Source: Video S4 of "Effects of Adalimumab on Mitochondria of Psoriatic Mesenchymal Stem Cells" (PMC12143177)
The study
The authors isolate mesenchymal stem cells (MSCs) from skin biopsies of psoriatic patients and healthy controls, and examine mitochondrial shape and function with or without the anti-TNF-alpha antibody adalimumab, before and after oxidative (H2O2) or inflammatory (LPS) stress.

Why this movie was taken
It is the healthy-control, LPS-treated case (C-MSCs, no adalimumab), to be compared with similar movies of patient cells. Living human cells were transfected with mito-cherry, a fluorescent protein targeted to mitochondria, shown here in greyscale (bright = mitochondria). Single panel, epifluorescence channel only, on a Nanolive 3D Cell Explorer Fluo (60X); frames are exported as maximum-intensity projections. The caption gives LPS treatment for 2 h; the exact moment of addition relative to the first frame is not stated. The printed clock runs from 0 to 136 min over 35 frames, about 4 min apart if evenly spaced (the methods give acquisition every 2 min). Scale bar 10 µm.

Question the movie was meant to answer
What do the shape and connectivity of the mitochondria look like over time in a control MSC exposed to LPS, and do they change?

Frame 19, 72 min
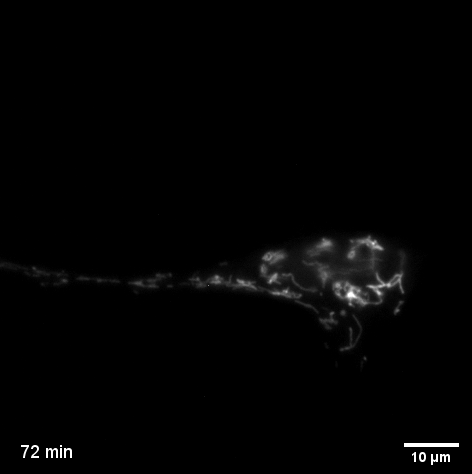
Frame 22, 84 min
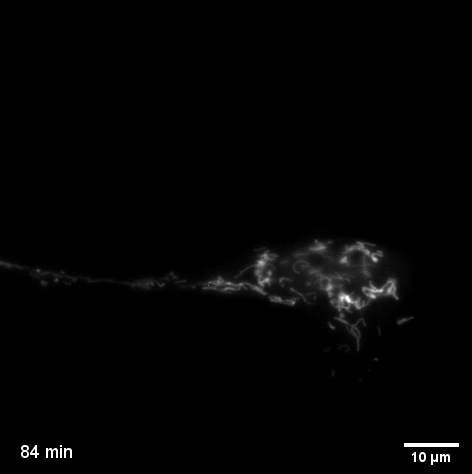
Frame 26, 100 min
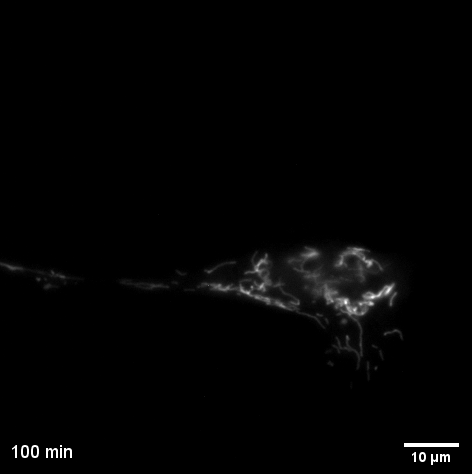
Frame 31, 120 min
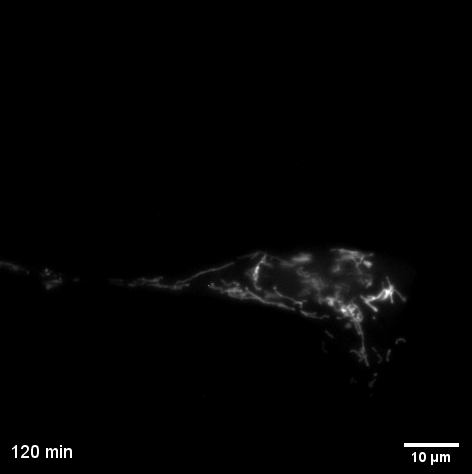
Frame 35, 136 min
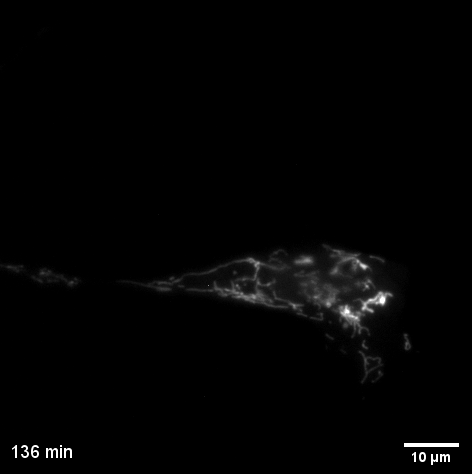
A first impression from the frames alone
Near-synchronous beading of separate tubules in one frame, with different outcomes 4 min later. Seen: at 132 min the neck's upper tubule is a row of beads, the stem in the extension is beaded, and spots sit on the lower-edge strand. At 136 min the neck tubule is smooth and reaches the near process, while the stem is broken to a short hook. Thick cluster mitochondria do not visibly bead. Known: pearling can be triggered by calcium, osmotic or tension change, or by light. Inference: one cell-wide trigger acted on thin tubules, and local tension or fission machinery decided between recovery and rupture. Two or three sites in one frame could still be chance.

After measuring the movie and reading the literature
One mitochondrion beads briefly, then looks smooth again
In one skin stem cell, one thin mitochondrion looked like a string of beads in a single picture and a smooth strand lay there four minutes later; only one of the three sites named by the first reader shows this, so a shared trigger is not supported.

First, what could not be tested: membrane continuity, calcium, tension, light dose and fission proteins. The label fills the mitochondrial matrix, frames are 4 min apart, and there is no untreated movie.

The finding joins three things near 132 min into one event. One of the three holds.

The upper tubule of the neck truly beads. Its brightness is even at 124 min (variation 0.18), lumpy at 128 (0.31), a row of spots at 132 (0.60) and even at 136 (0.18), and a second tracing agrees. Fluorescence in the neck is not lost. Spots lie about 2 µm apart. Frames are maximum projections and sharpness stays within its usual range, so defocus is unlikely.

The other two sites do not share the timing. The stem already has a gap at 128 min, which looks like progressive breakage. The lower-edge spot has been there since about 116 min, was brightest at 124, and sits by a lasting dense granule. Bead density over the cell is nominally highest at 132 min but barely above 120 min (3.33 against 3.29), whereas the same detector catches the abrupt, lasting fragmentation of Video S2. A search for one-frame bursts also fails to single out 132 min: four other frames score as high or higher, though by eye none of those is a row along an otherwise continuous tubule. Video S3, the same cell by refractive index, shows no step in outline or area. One shared trigger is therefore unsupported.

Among five fluorescence movies there are two clear events and one possible one. In Video S6, a patient cell given H2O2, one tubule beads for one frame at 52 min while close neighbours stay smooth, and is largely smooth 4 min later. Video S12 has a faint, short row for one frame. Video S8 showed none. These counts cannot be tied to any treatment or donor group.

In both clear events the free end was drawn back. I first read this as recoil, but the same neck strand was short and smooth at 108-112 min, so shortening alone does not produce beads. The cause stays open.

The best reading is brief local pearling of one mitochondrion, about 70%; breakage with re-fusion, or replacement by another strand, remains possible. None of the source paper's four figures shows it. The nearest paper opened describes reversible, light-induced pearling in dermal fibroblasts, and a review reports physiological pearling. This is an ordinary case of a known kind.

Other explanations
1) One cell-wide trigger with different local outcomes (first reader): about 5%. Against: 1 of 3 sites fits; stem gap and spot precede 132 min; area, lower edge and mean refractive index show no step (18395, 18258, 18260 px; 305.1-305.8 at 130-134 min). For: whole-cell bead density is nominally highest at 132 min, the fluorescence frame-to-frame correlation dips to 0.911 and the refractive-index one to 0.895, though each has equal or lower values elsewhere.
2) True fission and re-fusion, or replacement by another strand: about 20%. For: valley is half the smooth level; 4 min is long enough; the end at 136 min reaches far beyond that at 132. Against: beads lie on the tubule's line and signal is kept.
3) Focus or weaving through z: about 3%. Against: maximum projections, regional sharpness in the neighbouring range, beads brighter than the smooth tubule.
4) Granule bleed-through: about 2% for the row; bead (227,265) lies by a dense structure (242), but the densest ones at (223-228,250-257) carry almost no fluorescence (0-4). Possible for the lower-edge spot.
5) Phototoxicity is a possible trigger, not an alternative; untested.

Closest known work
Nearest opened: PMC11853634 (passages): reversible pearl-necklace mitochondria in human dermal fibroblasts under red-dye excitation with restricted fission. Same: skin mesenchymal-type cells, red excitation, reversal. Differs: network-wide, dyes, continued light; here one tubule, mito-cherry, reversal while imaging continued.
PMC13627768 (passages): review reporting Landoni et al. 2026 (not opened), frequent reversible physiological pearling, about 1 µm wavelength, calcium or mechanical triggers. Same: brief, reversible. Differs: fast imaging; our spacing is about 2 µm and continuity unresolved.
PMC5472732 (passages): spontaneous repeated constriction of the matrix compartment, mainly neurons, also fibroblasts. Same: constrictions in a matrix label. Differs: 5-s sampling.
PMC9410301 (abstract only): transient constrictions raised by H2O2 in a fungus.
What is left as new: only two examples in psoriasis-study MSCs.

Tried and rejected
Recoil as the cause, favoured in my first draft, is withdrawn because of the smooth short strand in frames 28-29. The burst detector does not single out 132 min; 12 candidate bursts in four movies were inspected: 2 clear, 1 possible, 9 not. Neck CVs are not unique at face value: 0.74 or 0.61 at 112 min, 0.44 or 0.41 at 120, 0.52 at 108; the overlays show the 108 and 112 min traces leaving the tubule at its left end and the 120 min trace running past its right end, so these are rejected as beading. A check failed; a check traces strayed; a wide window for the lower spot caught a neighbour and was narrowed. The refractive-index projection is too crowded to follow the neck tubule at 130 and 134 min.

